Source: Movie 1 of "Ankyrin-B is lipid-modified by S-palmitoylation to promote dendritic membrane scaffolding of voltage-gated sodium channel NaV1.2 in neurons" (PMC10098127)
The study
The authors ask whether the scaffolding protein ankyrin-B carries a lipid modification, S-palmitoylation, and whether this matters for its jobs in neurons, including transport of cargo along axons. They use cultured hippocampal neurons from Ank2 flox/flox mice, in which Cre removes ankyrin-B.

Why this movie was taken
It appears to be the control of the transport experiment: a neuron given only Syt1-tdTomato, without Cre, so ankyrin-B is kept. The condition is taken from the file number; nothing in the frames labels it. Left panel: Syt1-tdTomato (red), a tagged synaptic vesicle protein. Right panel: the same axon in greyscale with KymoToolBox tracking output; coloured dots mark particles the software classed as retrograde (red), anterograde (green) or stationary (blue). The region is mid-axon, at 4 days in vitro, imaged live at 37°C by fast Airyscan confocal, 5 frames per second, for about 30 s (clock in seconds). No scale bar is visible, and the frames do not mark which end leads to the cell body.

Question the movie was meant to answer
How do Syt1 particles behave along the axon of a control neuron: do they move, and if so in which direction, how far and how fast?

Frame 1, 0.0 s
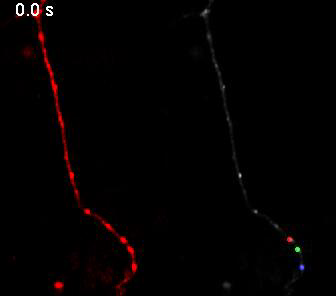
This axon is a transport line for synaptic vesicle precursors, seen here through synaptotagmin-1, a membrane protein that rides on them. Syt1 is made and sorted in the cell body, and in axons generally kinesins (KIF1A especially) carry such cargo outward along microtubules whose plus ends point distally, while dynein with dynactin brings it back. Carriers often pause, reverse or lodge at future synaptic sites. In other work, ankyrin-B couples dynactin to PI3P-rich membranes and promotes fast organelle transport; this neuron presumably keeps its ankyrin-B, so it should give the baseline against which loss is judged.

At this first moment the Syt1 cargo is unevenly distributed: discrete bright puncta sit on a fainter continuous signal along a thin process, which has a side branch at one end and curves at the other. The brighter puncta are probably single carriers or small clusters, and the fainter signal may be unresolved vesicles or Syt1 in the plasma membrane. Three neighbouring particles on the curved stretch are tagged retrograde, anterograde and stationary, suggesting opposite behaviours within a short length of axon. Those labels come from the software; a single frame cannot show motion, and the direction of the cell body is not marked.

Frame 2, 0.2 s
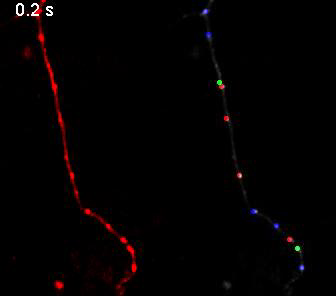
The Syt1 carriers have barely moved in this fifth of a second: the bright puncta keep their places along the axon. That is expected even if motors are engaged, because a vesicle travelling at a typical fast-transport speed of about 1 µm/s would cover only some 0.2 µm, close to the resolution limit. The new coloured dots therefore show more particles entering the tracking, not carriers starting to move.

The software now follows about eleven particles: five stationary, four retrograde and two anterograde. Opposite classes lie almost side by side on the straight stretch, so a single bright punctum there may hold more than one carrier, with kinesin- and dynein-driven cargo sharing the same short length of axon. Stationary tags sit at the branch point and at the sharp bend, where carriers may be paused or docked, though others are tagged elsewhere. Whether the directional labels reflect sustained runs or small jitter needs later frames.

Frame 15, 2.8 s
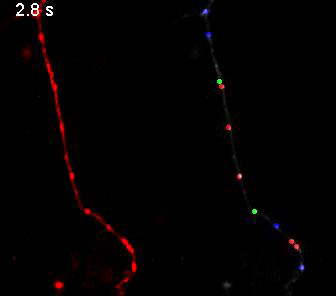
One Syt1 carrier on the straight stretch is now clearly being transported: over 2.6 s it creeps steadily toward the bend, covering about a sixth of its distance to the next tracked particle. The software calls this retrograde, so if its orientation is right the cell body lies beyond the curved end, and dynein-dynactin is probably the motor. The slow, unbroken progress suggests either a single run or brief steps and pauses too short to resolve here, and without a scale its speed cannot be given.

On the curve, two carriers draw together. The anterograde-tagged one shifts a little toward its neighbour and then holds, while the neighbour edges slightly the other way. The software reclassifies the first as retrograde by 1.0 s, but its fluorescence does not travel back, so this is a stop rather than a demonstrated reversal. Just beyond the bend, a dim, untracked punctum slides slightly toward it, probably a faint anterograde carrier that the software passes over.

Most other cargo stays put. The carrier at the bend changes class from stationary to retrograde to anterograde while hardly moving, so directional labels do not by themselves mean sustained transport. That weakens my earlier reading of neighbouring labels as mixed kinesin and dynein cargo.

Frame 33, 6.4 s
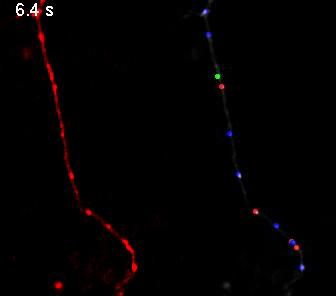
The Syt1 carrier that had been creeping toward the bend ends its run. It makes most of its further progress by about 4.0 s, slows, and is almost still from 5.2 s, when the software soon calls it stationary. The dynein presumed to pull it has probably let go, stalled against an opposing kinesin or met an obstacle; the frames cannot say which. So pauses occur even where ankyrin-B is presumably intact.

Farther up the straight stretch, an anterograde-tagged carrier pulls away from its nearly fixed neighbour toward the branch, also slowing late. Because it keeps one direction, a kinesin-driven run is likely, restoring some support for two-way traffic here.

On the curve, one carrier shifts toward the bend and then back, as if briefly switching motors, though overlapping tracks could produce this. The cargo at the bend drifts only slightly while its label keeps flipping, and the remaining puncta hold their places, so movement is short and intermittent.

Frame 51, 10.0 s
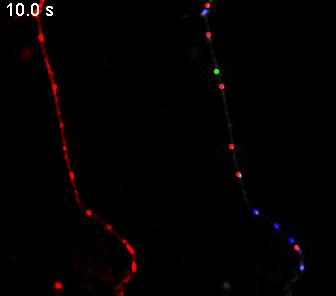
The straight-stretch Syt1 carrier was only pausing: my earlier note that it "ends its run" was premature. It sits still until about 7.0 s, then advances steadily toward the bend, covering about a third of the remaining gap to its neighbour by 10.0 s. Resuming in the same direction suggests the presumed dynein-dynactin stayed on the membrane or re-engaged, or an obstacle cleared, rather than kinesin taking over. This run-pause-run pattern is plausible normal behaviour for an ankyrin-B-containing axon.

The anterograde-tagged carrier farther up pauses longer, then jumps toward the branch between 9.4 and 10.0 s, faster than the retrograde one and probably on kinesin. Two-way traffic therefore continues.

On the curve, overlapping cargo separates: one carrier seems to move retrogradely into its next neighbour, leaving a small stationary punctum behind, although crowding makes identities uncertain.

The cargo at the bend and several other puncta hold position while their classes flip, more likely jitter than transport. A retrograde-tagged particle is newly tracked just beyond the branch, but has hardly moved.

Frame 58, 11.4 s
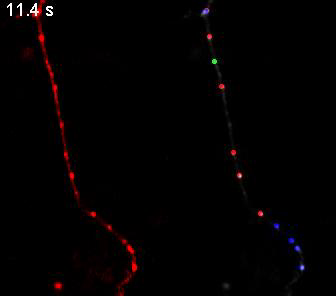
Kinesin and dynein are probably hauling Syt1 cargo in opposite directions at once: three or four carriers advance in 1.4 s, the busiest interval so far. On the straight stretch, the anterograde carrier continues toward the branch without another pause, closing over a quarter of the gap to the next tracked particle. Its retrograde counterpart hesitates briefly, then runs from about 10.4 s toward the bend, closing roughly a fifth of its gap. The anterograde run is again faster, though motor number and drag on the cargo could explain that as well as motor type.

The cargo at the bend, which I had put down to jitter, now truly leaves. From about 10.8 s it slides retrogradely around the curve, so it was probably a paused carrier, perhaps newly engaging dynein, rather than an anchored one. Beyond the branch, a retrograde-tagged particle seems to slip into the stationary cluster at the branch point, where they can no longer be separated.

Most cargo farther along the curve stays parked.

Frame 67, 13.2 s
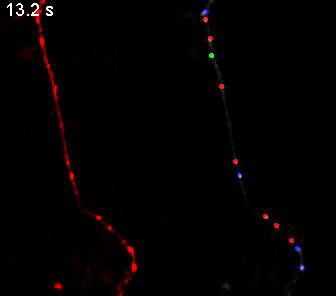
Two-way transport of Syt1 cargo continues, but the speed ranking has flipped. The anterograde carrier on the straight stretch stalls at about 11.6 s, resumes after 12.0 s and then speeds up again toward its neighbour near the branch, a bright parked cluster that itself starts to shift retrogradely late in the interval. Meanwhile the other straight-stretch carrier runs retrogradely almost without interruption, closing over a third of its remaining gap. My repeated remark that the anterograde run is faster therefore holds only for the earlier intervals; pausing seems to matter as much as motor type.

Dim, untracked Syt1 puncta also run anterogradely: one comes from just before the bend toward the long-parked carrier on the straight stretch, and a fainter one moves about midway along it. The software follows mainly bright cargo, so its tags probably undercount anterograde traffic.

At the branch point, a retrograde carrier emerges from the stationary cluster from about 12.0 s and moves down the main axon. It is probably the one that seemed to slip in from beyond the branch, so the cluster would be a place carriers can pass through, not a trap.

The carrier that left the bend advances until 12.0 s, then hesitates. A brief anterograde label there accompanies only a tiny backward step, too small to prove a motor switch. Cargo farther along the curve changes class without travelling.

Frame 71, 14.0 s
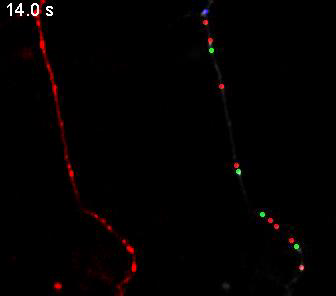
The Syt1 cargo that had hesitated after leaving the bend turns out to be at least two carriers, which now separate. From 13.6 s the single punctum divides: one part heads back toward the bend as anterograde, while the other continues retrogradely and has closed nearly 40% of its gap to the next particle since 13.2 s. Because the fluorescence itself splits, this is more than relabelling. One vesicle cluster probably shed carriers engaged with kinesin and dynein, though two carriers passing within the resolution limit, or fission of one membrane, would look similar. This supports my early idea of mixed cargo in one punctum.

Opposing carriers also converge on the straight stretch. Near the branch, the anterograde carrier and its retrograde neighbour reduce their gap by about 40%. Nearer the bend, the long-parked carrier begins to move anterogradely toward the oncoming retrograde one, more than halving theirs. It sets off at about 13.6 s, just as the dim anterograde punctum reaches it from the bend side; the newcomer may have nudged it or brought active kinesin, though coincidence is possible. On the curve, an anterograde label shifts slightly but leaves signal behind, so departure there is uncertain.

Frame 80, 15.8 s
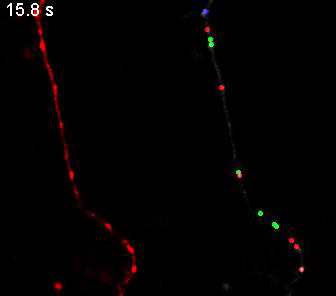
Opposing Syt1 carriers meet and overlap, and at least some seem to slide past each other rather than halt. On the straight stretch the oncoming pair coalesces by about 14.4 s into one bright punctum, whose centre then creeps toward the bend. By 15.8 s the retrograde tag lies on the bend side and the anterograde tag on the branch side, as expected if the retrograde carrier kept going on a separate microtubule. The two are still not resolved in the fluorescence, so a shared stop remains possible, and overlap does not show that membranes fused.

Near the branch the anterograde carrier also catches its neighbour at about 14.6 s, as that neighbour's own short retrograde shift comes to rest. By 15.8 s one anterograde track lies ahead on the branch side. It may have passed through, or its neighbour may have set off; identities are lost while they overlap. Meanwhile the carrier from the branch-point cluster keeps moving retrogradely toward them.

Beyond the bend, cargo does stop: the retrograde half of the split punctum reaches its neighbour by about 14.6 s and stays, so three puncta become two, while its anterograde partner gains only a little toward the bend. Docking, motor detachment or a shared pause site could explain this.

The doubtful departure farther along the curve comes to nothing: that cargo stays put and merely changes class.

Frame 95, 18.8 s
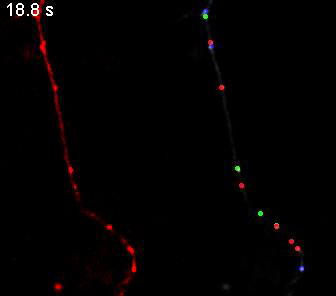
Opposing Syt1 carriers are passing each other rather than blocking one another. The overlapping straight-stretch pair comes apart by 16.4 s: one punctum continues toward the bend, closing about a fifth of its gap, while the brighter one waits, then creeps toward the branch. Each leaves in the direction it was travelling, and the retrograde one has lost almost no time in the overlap, so they probably passed on separate microtubules. Reversal of both is possible but less simple.

Near the branch, the anterograde carrier leaves its still neighbour, crosses the oncoming retrograde carrier at about 16.8 s without pausing and reaches the branch-point cluster by 18.8 s. The retrograde carrier, moving roughly half as fast, arrives beside that same neighbour. Steady progress in both suggests kinesin and dynein runs that barely interfere.

Beyond the bend, one carrier edges out of its merged punctum toward the bend, reverses after about 17.2 s and returns by 18.4 s, as in a brief tug-of-war or tethering. Cargo farther along the curve stays essentially parked.

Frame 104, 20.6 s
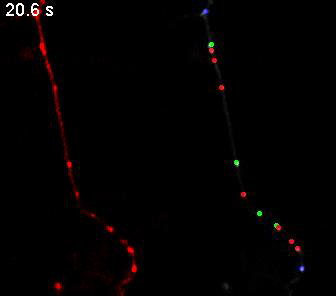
Dynein and kinesin probably keep separating the Syt1 carriers that had crossed. On the straight stretch, the retrograde carrier glides steadily toward the bend while its anterograde partner creeps and then quickens slightly toward the branch, so their spacing nearly doubles. Sustained departure in both directions strengthens the passing interpretation over a lasting halt.

Near the branch, a retrograde carrier overlaps its parked neighbour by 19.2 s, and a retrograde punctum emerges beyond from 19.4 s, already well toward the next tracked particle. It is much dimmer than the carrier that arrived and about twice as fast, so it may instead have been shed by the parked cluster, with the arriving carrier left behind in the overlap. From about 20.0 s what remains spreads into anterograde- and retrograde-tagged parts, and the second may be that arrival moving on. Either way, parked cargo does not lastingly block traffic, but the separation is small and identities are ambiguous.

The anterograde carrier that reached the branch-point cluster loses its separate track by 19.2 s; whether it docked, passed on or entered the branch is unclear. Beyond the bend, the merged cargo shifts only slightly retrogradely, while cargo farther along stays parked.

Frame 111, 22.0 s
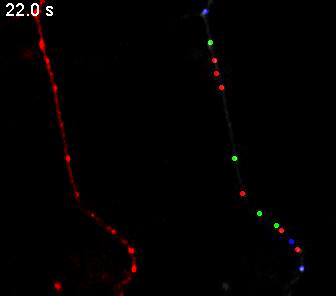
Dynein is probably drawing a second Syt1 carrier out of the parked cluster near the branch. The retrograde part I could barely separate at 20.6 s now moves steadily away, and its distance from the brighter remnant nearly triples. The remnant creeps only slightly toward the branch, so one active departure explains the split better than two opposing runs. This departing punctum is about as bright as the carrier that had arrived from the branch point, so it is probably that carrier resuming after a pause. The dimmer retrograde carrier ahead would then be the one the cluster released. It travels somewhat faster and closes almost half its gap to the next, motionless punctum, so the two seem to be driven independently along the same stretch of axon.

Beyond the bend, the merged cargo also resolves into two puncta, mostly after 21.2 s: one stays while the other edges retrogradely. They had evidently kept separate identities rather than fused permanently.

The retrograde carrier that had been gliding toward the bend now halts just short of it; its label flips without travel, so motors may be stalled or the cargo tethered. Its former crossing partner keeps creeping toward the branch, with a brief pause. Cargo on the curve and at the branch point stays parked.

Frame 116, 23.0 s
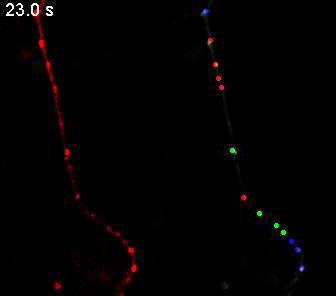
Motors are probably still drawing the two crossed Syt1 carriers apart on the straight stretch. The anterograde carrier shifts from creeping to a faster, unbroken run toward the branch. Its former partner, which I described as halted just short of the bend, edges retrogradely and then steps forward more clearly after 22.8 s, so that too was a pause. Their spacing grows by about a third. Faint Syt1 signal now trails the anterograde carrier, perhaps a dimmer, untracked carrier or a remnant left behind.

Near the branch, the leading retrograde carrier stops at about 22.6 s, short of its parked neighbour, while the one behind keeps advancing. Local tethering or motor detachment would explain a halt affecting only one carrier.

Beyond the bend, the split-off punctum moves farther retrogradely from its partner, even though its label turns anterograde at 22.6 s; the fluorescence gives no support for a motor switch. Cargo farther along the curve stays parked.

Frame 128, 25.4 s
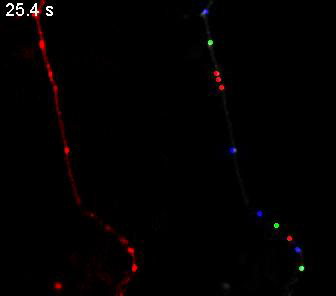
Dynein is probably still pulling Syt1 cargo retrogradely at two places, while the previously crossed pair has come to rest. Near the branch, the rear retrograde carrier hesitates briefly beside a dim stationary punctum, then advances steadily from about 23.8 s and more than halves its gap to the leading one, which stays halted. The dim punctum was already there at the start of the recording, so the carrier paused at it and moved on rather than shedding cargo. That carriers queue up here points to local pause sites, though chance stops are possible.

Beyond the bend, the split-off punctum steps back toward the bend between about 23.0 and 23.8 s, then runs retrogradely again, dimming as it nears its parked neighbour and merging with it by 25.4 s. The step is small but the fluorescence makes it while neighbouring puncta stay still, so kinesin or a tether may briefly have pulled against dynein.

On the straight stretch, the anterograde carrier's faster run ends by 23.4 s. Its former partner edges retrogradely until about 23.8 s, stalls, dims and loses its track by 25.4 s; its faint fluorescence persists, so this is not evidence of departure. Cargo farther along the curve stays parked.

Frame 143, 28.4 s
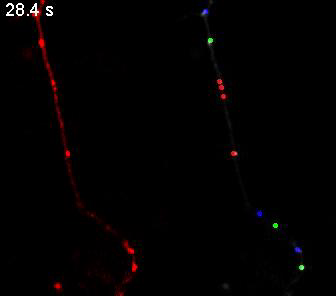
Dynein has probably re-engaged on the halted Syt1 cargo near the branch. The leading retrograde carrier starts again at about 26.0 s, merges with its parked neighbour by 27.4 s, and one punctum emerges beyond it by 28.0 s and keeps going. The carrier behind stops from about 26.4 s almost exactly where the leader had been halted, then sets off again by about 28.0 s. An anterograde carrier had also waited close to this spot at about 6 to 9.4 s, so a local pause site is plausible. Synaptic vesicle precursors in worm axons pause at microtubule ends (PMC7873188); a docking patch would also fit.

On the straight stretch, the resting anterograde carrier stays almost still until about 27.8 s, then turns and moves toward the bend. Its fluorescence shifts too, so this is the clearest reversal so far, with dynein probably overtaking kinesin. A faint punctum may leave it toward the branch from about 25.4 s, too dim to be tracked. Nearer the bend, the retrograde carrier that lost its tag is only a faint signal, but from about 26.8 s it edges on toward the bend, so losing its track did not end its transport.

Beyond the bend, the merged punctum drifts retrogradely and comes up against the next cluster, leaving its old position nearly empty, so its "parked" component was only paused. Cargo farther along stays put.

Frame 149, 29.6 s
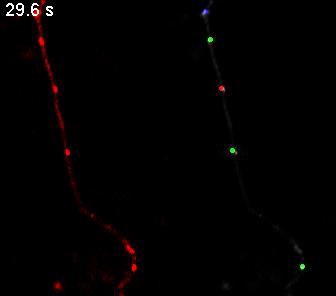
Kinesin and dynein are probably contesting the Syt1 carrier that had just reversed on the straight stretch. It creeps toward the bend until about 28.8 s, then turns back toward the branch. The punctum shifts as well as the label, though less, so this looks like a second short reversal, and the earlier dynein takeover I suggested was not lasting. Two turns within about 2 s suggest a tug-of-war, although a tethered carrier being jostled could look similar.

Near the branch, the trailing retrograde carrier reaches the parked punctum by 29.2 s and coalesces with it, just as the leader did before continuing beyond. The leader keeps advancing steadily, covering about a seventh of its gap to the next carrier by 29.4 s. It then loses its track and is hard to pick out by fluorescence, so its fate is unclear.

Tags also vanish along the curve, but the Syt1 signal remains: tracking ended there, and the cargo is still largely parked.

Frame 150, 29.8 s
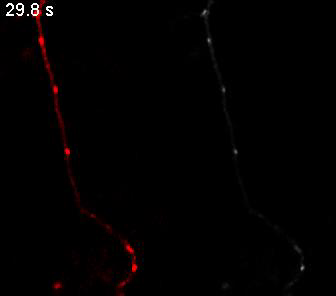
The Syt1 carriers do not visibly move in this last fifth of a second. All the tracking tags vanish, but bright Syt1 puncta remain at the branch point, along the straight stretch and on the curve, so the tracking has ended while the cargo is still in the axon. The carrier that had turned back toward the branch shifts no more than frame-to-frame flicker, so this frame cannot say whether kinesin has won its presumed tug-of-war. With the tags gone, some are seen to have sat slightly off their puncta, another reason to discount tiny labelled steps.

Over the whole 30 s, this presumed ankyrin-B-containing axon shows intermittent two-way transport: runs, pauses, a few short reversals and carriers that apparently pass each other, alongside much parked cargo. That gives a baseline, but one axon without a scale yields no absolute speeds and cannot show what ankyrin-B contributes.

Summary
Axons ship synaptic vesicle precursors both ways along microtubules: kinesins generally carry them outward, dynein-dynactin returns them, and cargo waits between runs. This axon's Syt1 carriers behave accordingly. From 0 to 10 s traffic is sparse, with one retrograde-tagged carrier on the straight stretch running, pausing at about 5–7 s and resuming. Between 10 and 14 s more cargo moves: the punctum parked at the bend leaves at about 10.8 s, and beyond the bend it divides from 13.6 s. Opposing carriers meet at about 14.4 s and come apart by 16.4 s with little change of pace, so they apparently pass; another pair crosses at about 16.8 s without stopping. From 20 to 28 s two retrograde carriers leave a parked cluster near the branch in file, halting and restarting. The brighter, rear one is probably cargo that had just arrived from the branch point. One carrier reverses twice, at about 27.8 and 29.0 s, possibly a motor tug-of-war. Puncta at the branch point and far along the curve stay largely parked. The motors are inferred, not seen.

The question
The movie answers partly. Syt1 particles do move, in both tagged directions, in intermittent runs among many parked puncta. The longest retrograde path, if identity survives the overlap at 14.4–16.4 s, covers about 40% of the branch-to-bend distance by 23.6 s; the carrier then loses its tag but edges on faintly. An anterograde carrier covers about 27% between 10.0 and 18.8 s, again through an overlap. Measured in that same distance, steady retrograde runs range from about 2% to 5% per second and the clearest anterograde run makes about 4%, so neither direction is consistently faster. Without a scale bar, absolute distance and speed cannot be given; "retrograde" rests on the software's orientation, and labels often flip without travel. One control axon cannot show what ankyrin-B contributes.

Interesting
Shared pause site: two retrograde carriers halt at the same spot near the branch (22.6–26.0 and 26.4–28.0 s), and an anterograde one waited close by (about 6–9.4 s). Worm synaptic vesicle precursors pause at microtubule ends, though retrograde pauses there rarely exceed 1 s (PMC7873188), so a nascent presynaptic site or tether is also possible. Fairly sure they stop there; the cause is a guess. Test by mapping many pauses against microtubule-end and active-zone markers.

Dim anterograde traffic: at least three faint puncta the software does not tag run anterogradely (about 1.5–4.3, 11–13.6 and 12–14.6 s), one reaching a parked carrier just as it sets off. Tracking bright cargo may undercount outward transport. Moderately sure of the runs, as they are faint. Test with brighter labelling or single-vesicle detection.

Local redistribution: Syt1 puncta at and just beyond the bend fall to under 30% of their starting brightness, while the axon as a whole keeps about 60% and puncta farther along the curve over 80%. Transport may empty one segment within 30 s. Fairly sure, because departures are visible and exceed bleaching, though local focus change and display saturation could contribute. Test with longer recordings and a stable axonal reference marker.

